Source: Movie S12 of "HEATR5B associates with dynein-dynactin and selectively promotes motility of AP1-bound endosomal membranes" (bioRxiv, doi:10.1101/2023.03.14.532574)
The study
The authors study HEATR5B (Heatr5 in Drosophila), a protein that interacts with the clathrin adaptor complex AP1, and ask what it does in dynein function and membrane trafficking, in human cells and fly embryos.

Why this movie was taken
It looks at AP1-positive structures relative to the Golgi in a living syncytial blastoderm Drosophila embryo. The embryo comes from GFP-Golgin-245 knock-in mothers, with no Heatr5 disruption. Green should be GFP-Golgin-245, a trans-Golgi marker (the Drosophila Golgi is made of dispersed mini-stacks). Red/pink should be AP1γ, labelled by injecting an anti-AP1γ antibody bound to an Alexa555 secondary antibody; colours are inferred from the fluorophores. Single panel, a small crop of a larger movie, in the upper basal cytoplasm (below the nuclei). Apical is up. The channels were imaged one after the other on a spinning disk microscope (exposures 0.5 s for AP1γ, 1 s for GFP). Each loop is 56 s of real time and the file appears to repeat the loop. A yellow arrow may mark a particle. Scale not stated.

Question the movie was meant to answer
How do AP1γ puncta and Golgin-245 structures behave relative to each other over time?

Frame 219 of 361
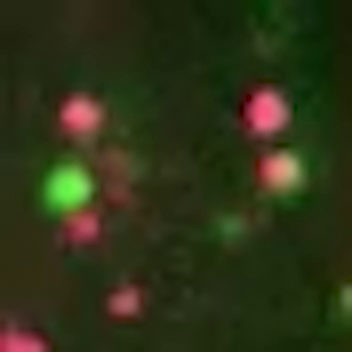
The syncytial blastoderm is exporting and sorting membrane through many small, scattered Golgi mini-stacks rather than one ribbon, and this crop catches a few of them in the cytoplasm shared below the nuclei. GFP-Golgin-245 is a tether on trans-Golgi membranes. AP1, recruited in other cells by Arf1 and PI4P, selects cargo and gathers clathrin on trans-Golgi and endosomal membranes. Microtubules in this embryo mostly point their minus ends apically, so dynein would carry AP1 carriers toward the nuclei and kinesins would carry them basally. The movie asks whether AP1 structures stay on the Golgi or travel independently of it, with Heatr5 intact.

At this moment AP1γ is in several relationships with the Golgi. One strong Golgin-245 body has an AP1γ punctum pressed against its basal side, with little overlap, as expected for an AP1 domain beside the trans-Golgi or a carrier docked or passing there. Another structure carries both markers, slightly offset; sequential exposures could add to that offset if it is moving. Other AP1γ puncta have no obvious Golgin-245, so they are probably free carriers or endosomes, though out-of-focus Golgi cannot be excluded. One frame cannot show which are moving, or whether the touching punctum is leaving, arriving or resident.

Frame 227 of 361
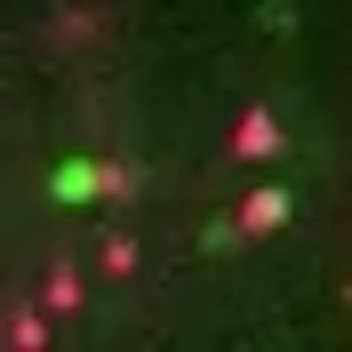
AP1γ carriers are moving independently of the Golgi here, and in both directions. The punctum pressed against the strong Golgin-245 body separates and travels basally by more than that Golgi's own width, leaving clear cytoplasm between them. The Golgi itself shifts apically by less than half its width and then slips most of the way back. So the punctum was not a fixed Golgi domain. It takes no detectable Golgin-245 with it, but whether it budded there or was only passing is unresolved. Meanwhile the AP1γ punctum apical to the same Golgi first dips toward it, then reverses, runs apically and dims, probably leaving the focal plane. Another moves up from below, then slips back slightly. Opposite, unequal movements rule out bulk flow alone and fit dynein- and kinesin-driven transport, although neither motor is visible.

A fainter AP1γ signal stays beside this Golgi and ends against its flank, perhaps a more stable AP1 domain. The double-labelled structure shifts basally with its markers still paired and offset, so this AP1γ is probably attached to Golgi membrane. Its neighbours shift basally too, so local drift may contribute.

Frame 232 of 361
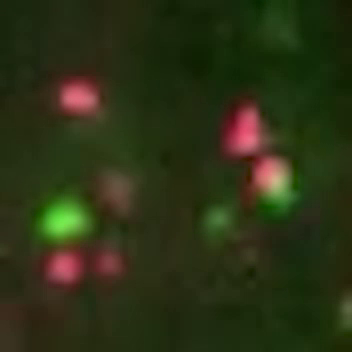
AP1γ carriers keep reversing direction and make contacts with the Golgi that come and go. The bright carrier basal to the strong Golgin-245 body hesitates, drifts slightly basally, then turns and runs apically until it abuts that Golgi's basal face. The Golgi itself moves steadily basally, so both close the gap; whether the carrier docks or merely passes is unresolved. The carrier that had dimmed apically now returns basally and brightens, faster than the Golgi, probably as it comes back into focus. Such reversals fit carriers that engage both dynein and kinesin; purified vesicles carrying both motors also reverse without any added regulator (PMC10662051).

The faint AP1γ beside this Golgi fades and is left behind as the Golgi moves, which weakens my idea of a stable domain there.

The double-labelled structure first dips slightly basally, then moves apically, fastest in the last step, with Golgin-245 trailing AP1γ. Trans-Golgi membrane therefore probably travels with some AP1, perhaps pulled by dynein, although sequential exposure could exaggerate the lag if Golgin-245 was captured first. It ends close to another AP1γ punctum, with no visible merging.

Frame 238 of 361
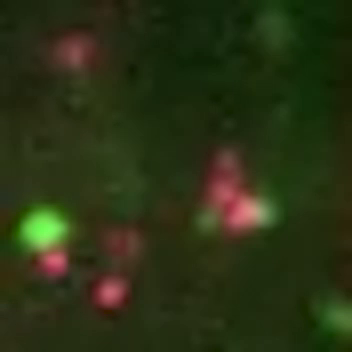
AP1γ carriers continue to move independently of each other, while one Golgi-AP1 pairing survives a change of direction. The double-labelled structure reverses from its apical jump and moves basally. Its Golgin-245 first swings level with AP1γ, so part of the earlier lag may have been motion between exposures, if Golgin-245 was captured first. The two then travel together, their overlap narrowing without a clear gap, which supports physical attachment; the trans-Golgi membrane may be rotating or stretching.

An elongated AP1γ structure descends faster, resolves into two lobes and touches this pair. It could be a tubular endosome or two clustered carriers; fusion is not shown.

Around the strong Golgin-245 body, one AP1γ carrier runs basally, and the one above creeps basally, stalls, then runs apically and dims. The carrier on the Golgi's basal face fades to a faint trace at its basal-lateral edge, then a bright punctum reappears under the Golgi: return into focus, rearrangement or a replacement would all fit. The faint AP1γ nearby also travels basally, further evidence against a fixed domain.

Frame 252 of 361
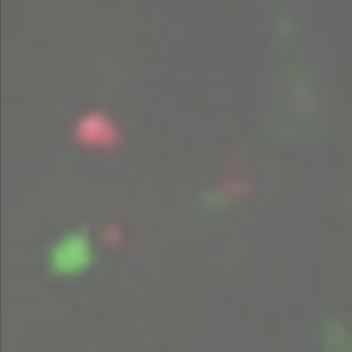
AP1γ contacts with the Golgi dissolve on one side and persist on the other. The punctum on the strong Golgin-245 body's basal face steps off basally, swings back against the Golgi for one image, then is lost from view, probably out of focus. Whether it was a returning carrier or a replacement, it was not resident. A carrier deeper down reverses and runs apically past this Golgi's flank, where a second AP1γ punctum appears; their later identities are ambiguous. One of the two makes a fast apical run and ends against the basal side of the uppermost carrier, which has itself turned basally, brightened and stalled. Fusion is not shown.

The touching structures separate without visible fusion. The elongated AP1γ body meets a faint Golgin-245 spot that lay beside the pair, and the two then stay closely associated, Golgin-245 mostly basal. My earlier reading of it as an endosome or free carriers is therefore weaker: it may be Golgi-attached. The original pair moves apically with both markers, Golgin-245 trailing, and dims, while a faint elongated stretch of Golgin-245 appears ahead of it. The run again suggests minus-end transport, probably by dynein, of trans-Golgi with its AP1. The final overall paling is the movie fading out, not AP1 loss.

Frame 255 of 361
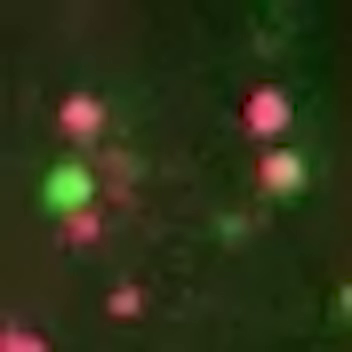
The recording has restarted, so the sudden return of AP1γ puncta and the apical jump of the strong Golgin-245 body are not new recruitment or transport. The embryo is back in its opening arrangement: AP1γ abuts that Golgi's basal face, and the double-labelled structure lies just basal to a bright AP1γ punctum. What follows is therefore the same behaviour replayed, not independent evidence.

Comparing loop end with loop start still helps. In under a minute this Golgi moved basally by roughly its own width and kept its identity, while its basal AP1γ contact was lost, so the Golgi outlasts that association.

Just after the restart, the double-labelled structure moves basally while the AP1γ punctum above it shifts slightly apically, so the two part. Its markers still overlap, with Golgin-245 to one side of AP1γ, which again fits AP1 on trans-Golgi membrane beside a separate carrier. A deeper AP1γ punctum becomes visible without obvious Golgin-245, probably entering focus, though the fade-in may have hidden it.

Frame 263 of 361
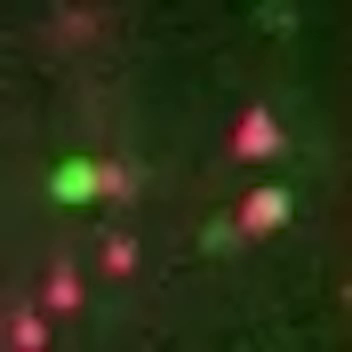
Replayed, the opening departures add detail but no independent evidence: AP1γ carriers travel in bursts. The carrier on the strong Golgin-245 body's basal face detaches and moves basally in steps separated by pauses. The one above first dips toward this Golgi, nearly touching it, then reverses, runs apically in steps and dims. The Golgi shifts only modestly apically and partly returns, so motors probably act on the carriers individually. Deeper down, a broad AP1γ body resolves into two puncta, one of which soon leaves view; clustered carriers separating is as likely as fission.

The faint AP1γ at this Golgi's flank gathers from an elongated, two-part signal into a rounder, brighter punctum, through focus or condensation, though we know it later disperses.

The double-labelled structure moves basally farther than the AP1γ punctum above it, so drift alone cannot explain it. Its AP1γ and Golgin-245 become more side by side while still touching. Because this offset is largely sideways to the travel, sequential exposure explains little of it; distinct, connected domains, turning or stretching, fit better.

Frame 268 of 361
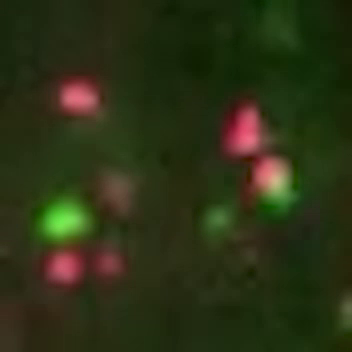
This replay adds shape and timing, not new evidence. The carrier basal to the strong Golgin-245 body is stretched along the apical-basal axis even while it slows and turns. Blur within a 0.5 s exposure therefore explains little of it, and a short tubule or a membrane pulled between opposing motors is more likely. It then runs apically and looks rounder as it meets the Golgi's basal face. The Golgi moves steadily basally to meet it. A second AP1γ punctum wavers and ends beside them, while the flank AP1γ lags and fades. The uppermost carrier descends about twice as far as this Golgi, more than shared drift would give.

The double-labelled structure first dips slightly basally, then turns apically, accelerates and closes on the nearly stationary AP1γ punctum above it. Its Golgin-245 swings from beside AP1γ to behind it as speed rises, as sequential exposure would produce if Golgin-245 was captured first, though towed membrane also fits. The nearby faint Golgin-245 spot rises less, so local drift may contribute.

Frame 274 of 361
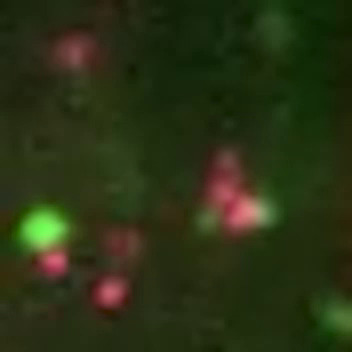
This replay adds detail, not new evidence. AP1γ carriers stall before they run. The uppermost one creeps basally, hesitates, then runs apically and dims. Beside the strong Golgin-245 body, the basal-face carrier fades to a faint smear at the Golgi's edge while its neighbour brightens, and the neighbour then runs basally. The punctum that regains brightness under this Golgi first appears faintly between the two, so arrival from the neighbour's side is possible alongside refocusing.

The double-labelled structure travels basally much farther than the faint Golgin-245 spot beside it, so local drift cannot explain its run. Its Golgin-245 swings from basal to lateral of AP1γ and stays offset as movement slows; imaging lag may contribute, but a real side-by-side arrangement remains likely.

The elongated AP1γ body descends, becomes two-lobed and dimmer, and touches this pair. The pair's AP1γ now lies between two Golgin-245 structures, so proximity alone cannot say which Golgi an AP1γ domain belongs to.

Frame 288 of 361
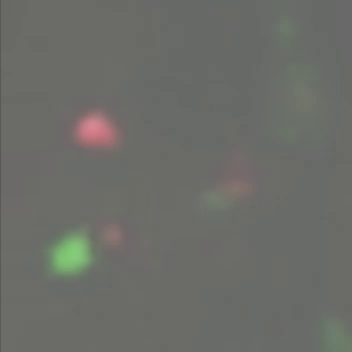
Trans-Golgi membrane and AP1 travel together for part of this replay, while nearby AP1γ carriers run separately. The double-labelled pair briefly overlaps more fully, lingers side by side, then runs apically and dims, Golgin-245 swinging from lateral to trailing; minus-end transport by dynein would fit. Sequential exposure would make Golgin-245 trail only if it was captured before AP1γ, and the order is not stated, so towed membrane remains a real alternative.

The elongated AP1γ body meets the faint Golgin-245 spot, overlaps it, then lies mostly apical to it. They stay paired with little net travel, so this offset probably reflects adjoining domains rather than imaging lag.

Around the strong Golgin-245 body, the basal carrier steps away, returns against the Golgi for one image, then leaves view. A deeper punctum turns apically and a second appears. One outruns the other, covering about a Golgi-width per image at its fastest, and ends touching the basal side of the uppermost carrier, while the other stays beside the Golgi. The uppermost carrier had descended much faster than this Golgi and then stalled. The final paling is the movie's fade-out, not AP1 loss.

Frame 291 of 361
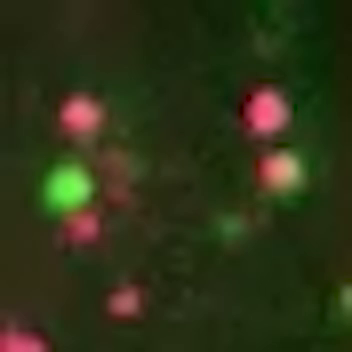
The recording has looped again, so the Golgi's apical jump and the return of lost AP1γ puncta are the opening scene replayed, not transport or recruitment, and they do not count as another observation.

Within the first step after the restart, AP1γ structures already move in different directions. The AP1γ punctum above the double-labelled structure shifts slightly apically while that structure moves basally, so a gap opens between them. The faint Golgin-245 spot nearby does not share this basal shift, so local flow is an unlikely cause. AP1γ and Golgin-245 stay partly overlapped, Golgin-245 to one side, as the pair moves, again fitting AP1 on trans-Golgi membrane that is probably motor-driven. The two neighbours' brief contact looks like proximity rather than shared membrane.

The uppermost carrier dips toward the strong Golgin-245 body as that Golgi edges apically, while AP1γ stays against its basal face. The deeper punctum is not simply revealed by the fade-in: in the unfaded copy of the preceding image it is only a faint streak along the apical-basal axis, so it was probably entering fast or coming into focus.

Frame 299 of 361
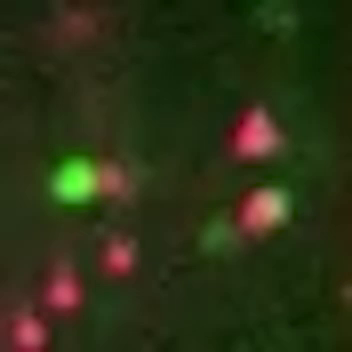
AP1γ carriers run along separate paths past the strong Golgin-245 body. This is the same recording replayed, so it refines the account without adding evidence. As the basal-face carrier leaves basally in bursts, the deeper punctum climbs apically. They pass level with each other without touching, then step in opposite directions. Flow cannot readily carry such near neighbours opposite ways, so motors on separate microtubules probably do. The departing carrier ends with a faint apical tail, perhaps a trailing tubule, though exposure blur could contribute. The climbing punctum's final slip-back coincides with small basal shifts of this Golgi and the upper AP1γ punctum near the double-labelled structure, so drift may explain part of it.

The flank AP1γ comes to lie at the Golgi's basal-lateral edge, partly because it shifts basally and partly because the Golgi shifts apically, then returns level with it. Its spacing from the Golgi changes little, although its two-part signal also changes brightness. Brief tethering or Golgi rotation would fit, but does not show a permanent domain.

The double-labelled structure and the AP1γ above it share small back-and-forth shifts, suggesting common drift, but the former travels farther basally with both markers attached.

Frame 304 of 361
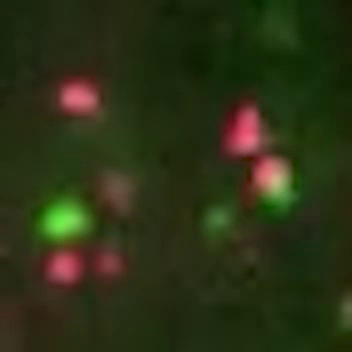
AP1γ carriers sort themselves by individual transport while the strong Golgin-245 body moves steadily basally; this is the same recording replayed, so it refines the account without adding evidence. The deepest AP1γ punctum runs basally out of the crop while its neighbour stalls, steps basally, pauses and then accelerates apically to the Golgi's basal face. Neighbours parting like this fit separate motor engagement better than flow. The second punctum first jumps apically, then descends at nearly the Golgi's pace and dims, and in the last step shifts slightly sideways toward the carrier, so drift explains only part of its path. The uppermost carrier descends without pausing at about twice the Golgi's pace, as directed transport would.

The flank AP1γ separates sideways first, keeps partial pace, then lags. The double-labelled structure first dips basally alongside the AP1γ above it. That shared dip may be drift, although the pair dips farther; the later apical run is not, because it far exceeds its neighbours' movement, and dynein is a plausible driver. Golgin-245 trails only during that run.

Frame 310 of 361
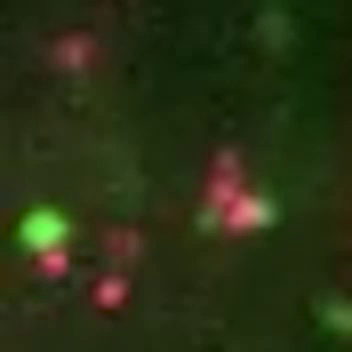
AP1γ carriers switch from stalling to running at nearly the same moment but in opposite directions; this is the same recording replayed, so it adds detail only. The uppermost carrier stops creeping basally and runs apically, dimming, just as the punctum beside the strong Golgin-245 body starts a steady basal run. This Golgi stays put until late, so flow cannot explain both runs, and separate dynein- and kinesin-driven movement remains likely. The flank AP1γ had already begun descending, and it slows as it goes.

The basal-face AP1γ never clearly disappears: a faint trace stays at the Golgi's basal-lateral edge, then brightens underneath it, favouring refocusing or rearrangement over a replacement.

In the double-labelled structure, Golgin-245 swings beside AP1γ before the main basal run. The faint Golgin-245 spot rises similarly, so drift may contribute, but the side-by-side offset persists as the pair slows. The elongated AP1γ body keeps descending and catches up; its lobes remain distinguishable, and no fusion is evident.

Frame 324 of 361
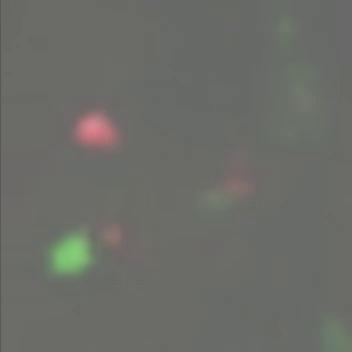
Trans-Golgi membrane and its associated AP1γ keep rearranging while free AP1γ carriers come and go; this is the same recording replayed, so it adds detail only. In the double-labelled pair, AP1γ and Golgin-245 first overlap more fully, then sit side by side, then run apically with Golgin-245 trailing. The brief overlap fits turning or flexing of connected membrane. The elongated AP1γ body stays behind with the faint Golgin-245 spot, so the pair's apical run is not local flow; dynein is a plausible driver.

The strong Golgin-245 body loses its basal AP1γ contact, descends, then drifts slightly apically near the end. A nearby AP1γ punctum rises alongside it, so shared drift or a loose tether is possible. Two puncta come close enough here that their identities cannot be followed through the encounter. One then runs apically far faster than the Golgi, so drift cannot carry it, and comes to rest against the uppermost carrier's basal side, where contact and fusion cannot be told apart. The uppermost carrier hesitates, accelerates basally, then stalls. The last paling is the fade-out.

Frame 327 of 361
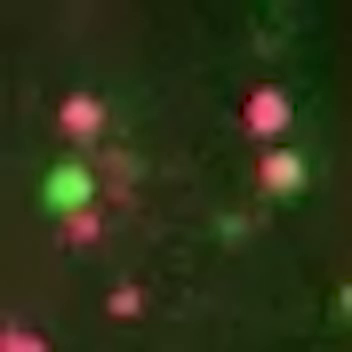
The same recording has started again, so the strong Golgin-245 body's apical jump and the returned AP1γ puncta are neither transport nor recruitment, and this pass adds no independent evidence.

In the first real step, AP1γ's hold on that Golgi already seems to loosen. The Golgi edges apically while the AP1γ on its basal face does not follow, so their centres move slightly apart although their edges still touch. One small step cannot show whether a tether is releasing. The uppermost carrier dips basally over the same step, so the movement is not shared flow.

In the double-labelled structure, Golgin-245 sits to one side of AP1γ from the outset. Because that offset lies largely across its basal travel, sequential exposure explains little of it, and adjoining domains on connected trans-Golgi membrane remain likely. The flank AP1γ looks elongated and faintly two-part, perhaps a tubule or two carriers.

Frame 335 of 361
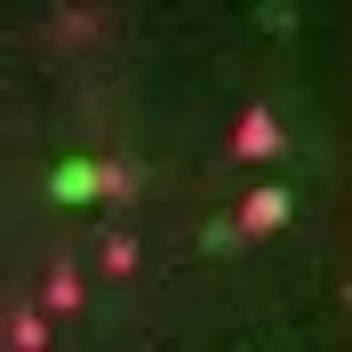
AP1γ leaves the Golgi by directed transport as the same recording replays, adding detail only. The carrier on the strong Golgin-245 body's basal face separates and runs basally while that Golgi shifts modestly apically, then partly returns, so both movements open the gap. Beside it, the deep punctum climbs in two spurts, which fits intermittent dynein pulling.

The departing carrier pauses more than once. One of those pauses is weak evidence of stalling, because nearly every structure halts in that same step, but in others the uppermost carrier keeps running, so those pauses belong to the carrier itself. The deep punctum's final slip-back is partly shared by the Golgi and by another AP1γ punctum, which move about half as far, so drift may account for some of it.

The departing carrier keeps an apical tail while the deep punctum moves comparably far without one, so trailing membrane is somewhat favoured over blur. In the double-labelled structure, Golgin-245 swings from slightly basal to slightly apical of AP1γ during a basal run only partly shared by neighbours. Towed or turning trans-Golgi membrane would fit, as would exposure lag if Golgin-245 was captured first.

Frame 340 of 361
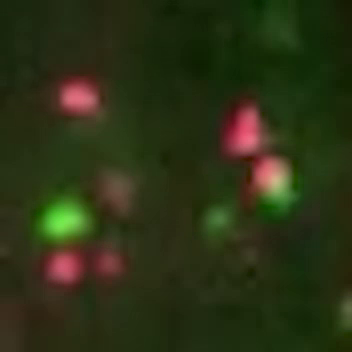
AP1γ carriers approach and pass the strong Golgin-245 body on their own schedules; the same recording is replaying, so this adds detail only. As that Golgi moves basally in small, uneven steps, the carrier beneath it creeps basally while elongated, then reverses and accelerates apically until their edges meet. A switch from kinesin- to dynein-dominated pulling would fit, but docking is not shown.

The dimmer punctum beside it descends with the Golgi for only two steps; in the last step it shifts slightly apically and sideways toward the carrier, which argues against a tether to the Golgi. The uppermost carrier is widest across its path as it descends, which motion blur would not produce; a tubule or clustered carriers would.

In the double-labelled structure, Golgin-245 starts slightly apical to AP1γ, drops just behind it as the apical run begins, then trails clearly in the fastest step. AP1γ also leaves a faint basal trace, so either stretched membrane or blur is possible.

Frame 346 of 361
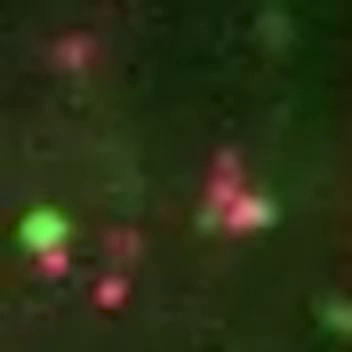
AP1γ carriers switch from stalling to directed runs while the pairing with trans-Golgi membrane holds. The same recording is replaying, so this adds detail only. The uppermost carrier creeps basally, stalls, then runs apically in uneven steps and dims, while the punctum beside the strong Golgin-245 body turns basally. The flank AP1γ starts earlier and passes from this Golgi's apical side to its basal side, so it was not anchored there.

The faint basal-face trace briefly shifts toward the departing punctum before brightening under the Golgi as that punctum leaves. Clustered carriers separating, or connected membrane dividing, would both fit.

The elongated AP1γ body descends with its broad end leading. Its two lobes then move apart as the basal lobe advances faster, which favours stretched membrane or two linked carriers over a rigid particle.

The faint Golgin-245 spot changes shape as well as position: it elongates obliquely and then rounds up, probably by bending or turning. The double-labelled pair stays side by side during its basal run, its centres spreading slightly, as adjoining domains would allow.

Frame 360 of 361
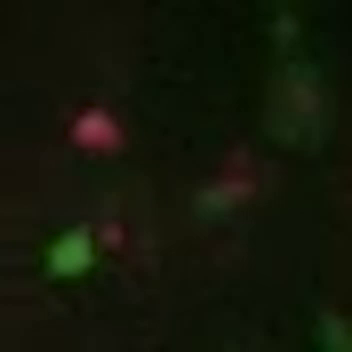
AP1γ leaves one Golgi by its own movement and accompanies trans-Golgi membrane on a run elsewhere; the same recording is replaying, so this adds detail only. The basal-face carrier separates from the strong Golgin-245 body while that Golgi is still nearly stationary, so Golgi movement did not pull them apart. As the Golgi then begins to drop basally, the carrier swings back under it for one image and is lost from view, so the final loss may be a change of focus. The neighbouring carrier then turns apically and a second punctum appears beside it. One runs ahead, though which is unclear, and comes to touch the basal side of the uppermost carrier, which had turned basally, sped up and stalled.

The elongated AP1γ body overlaps the faint Golgin-245 spot, then dims as the double-labelled pair departs apically. Focus change or AP1γ leaving with the pair could explain this; transfer is not shown. The body's own Golgin-245 later swings from basal to oblique, favouring flexible attachment.

As the pair departs with Golgin-245 trailing its AP1γ, an elongated chain of faint Golgin-245 also appears ahead late, either separate mini-stacks entering focus or extended membrane. The final darkening is the fade-out.

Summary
This embryo sorts membrane through scattered Golgi mini-stacks, with AP1γ carriers moving between them. One 56 s sequence of 36 images repeats, so there is only one observation; times below are estimates at about 1.6 s per image, counted from frame 219. An arrow on the held opening image marks the double-labelled structure, whose AP1γ there touches the AP1γ above it.

Near the start (frames 219, 255, 291), AP1γ abuts the basal face of a strong Golgin-245 body, while the double-labelled structure carries both markers, side by side. By about 12 s (frame 227), the abutting carrier has departed basally and a neighbour has moved apically. Around 20 s (frame 232), carriers reverse and one returns to the Golgi. Around 30 s (frame 238), the double-labelled structure runs basally and an elongated AP1γ body reaches it. By 50 s (frame 252), that body sits with a faint Golgin-245 spot, the double-labelled pair has run apically and dimmed, and the strong Golgi, displaced basally, has lost its basal contact. Another AP1γ punctum has run apically past it to touch the uppermost carrier.

Opposite, reversing runs are consistent with carriers engaging both dynein and kinesin, though no motor is visible. The endings are fade-outs.

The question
The movie answers partly. AP1γ and Golgin-245 are neither permanently joined nor fully independent. Some AP1γ puncta travel without detectable Golgin-245 and make passing contacts with the Golgi: compare frame 219 with frames 227, 232 and 252, or 291 with 324. Other AP1γ stays paired with trans-Golgi membrane while both move, usually offset rather than fully merged (frames 232, 238, 252, 274 and 288). In other Drosophila cells, recycling endosomes likewise attach to and leave the trans side of Golgi stacks (PMC7202783), but nothing here marks endosomes. The movie does not clearly show a carrier budding from or fusing with a Golgi. One short crop, changing focus, ambiguous identities and sequential exposures limit the reading, and with no Heatr5 disruption or dynein perturbation it cannot assign roles to either.

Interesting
1. Golgin-245 moves with AP1γ through reversals, and its position around AP1γ swings. Along the apical-basal axis it tends to trail in both directions, more so after larger steps, as towed membrane would, but also as imaging lag would if Golgin-245 was captured first. A sideways offset persists through most of the sequence, even at rest, and is more likely real. Motors may haul whole trans-Golgi fragments whose domains are flexibly linked. I am fairly confident of the pairing, less of the linkage. Simultaneous two-colour imaging, with the exposure order swapped as a control, would test it.

2. The strong Golgi first edges apically, then moves mainly basally, never more than about a third of its own width per image, while nearby AP1γ carriers run and reverse, the fastest covering about a Golgi-width. Golgi and carriers may engage motors differently, or large stacks may be more restrained. Confidence is moderate for the contrast, low for the cause. Tracking many structures with labelled microtubules, before and after acute dynein or kinesin inhibition, would separate these.

3. The elongated AP1γ body becomes two-lobed, then settles beside faint Golgin-245. It could be a tubule, clustered carriers or an endosome meeting the Golgi. Confidence in any one is low, and the bivalent antibodies might cluster AP1. Endogenously tagged AP1 with Rab11 and clathrin markers, imaged at super-resolution or by correlative electron microscopy, would tell.

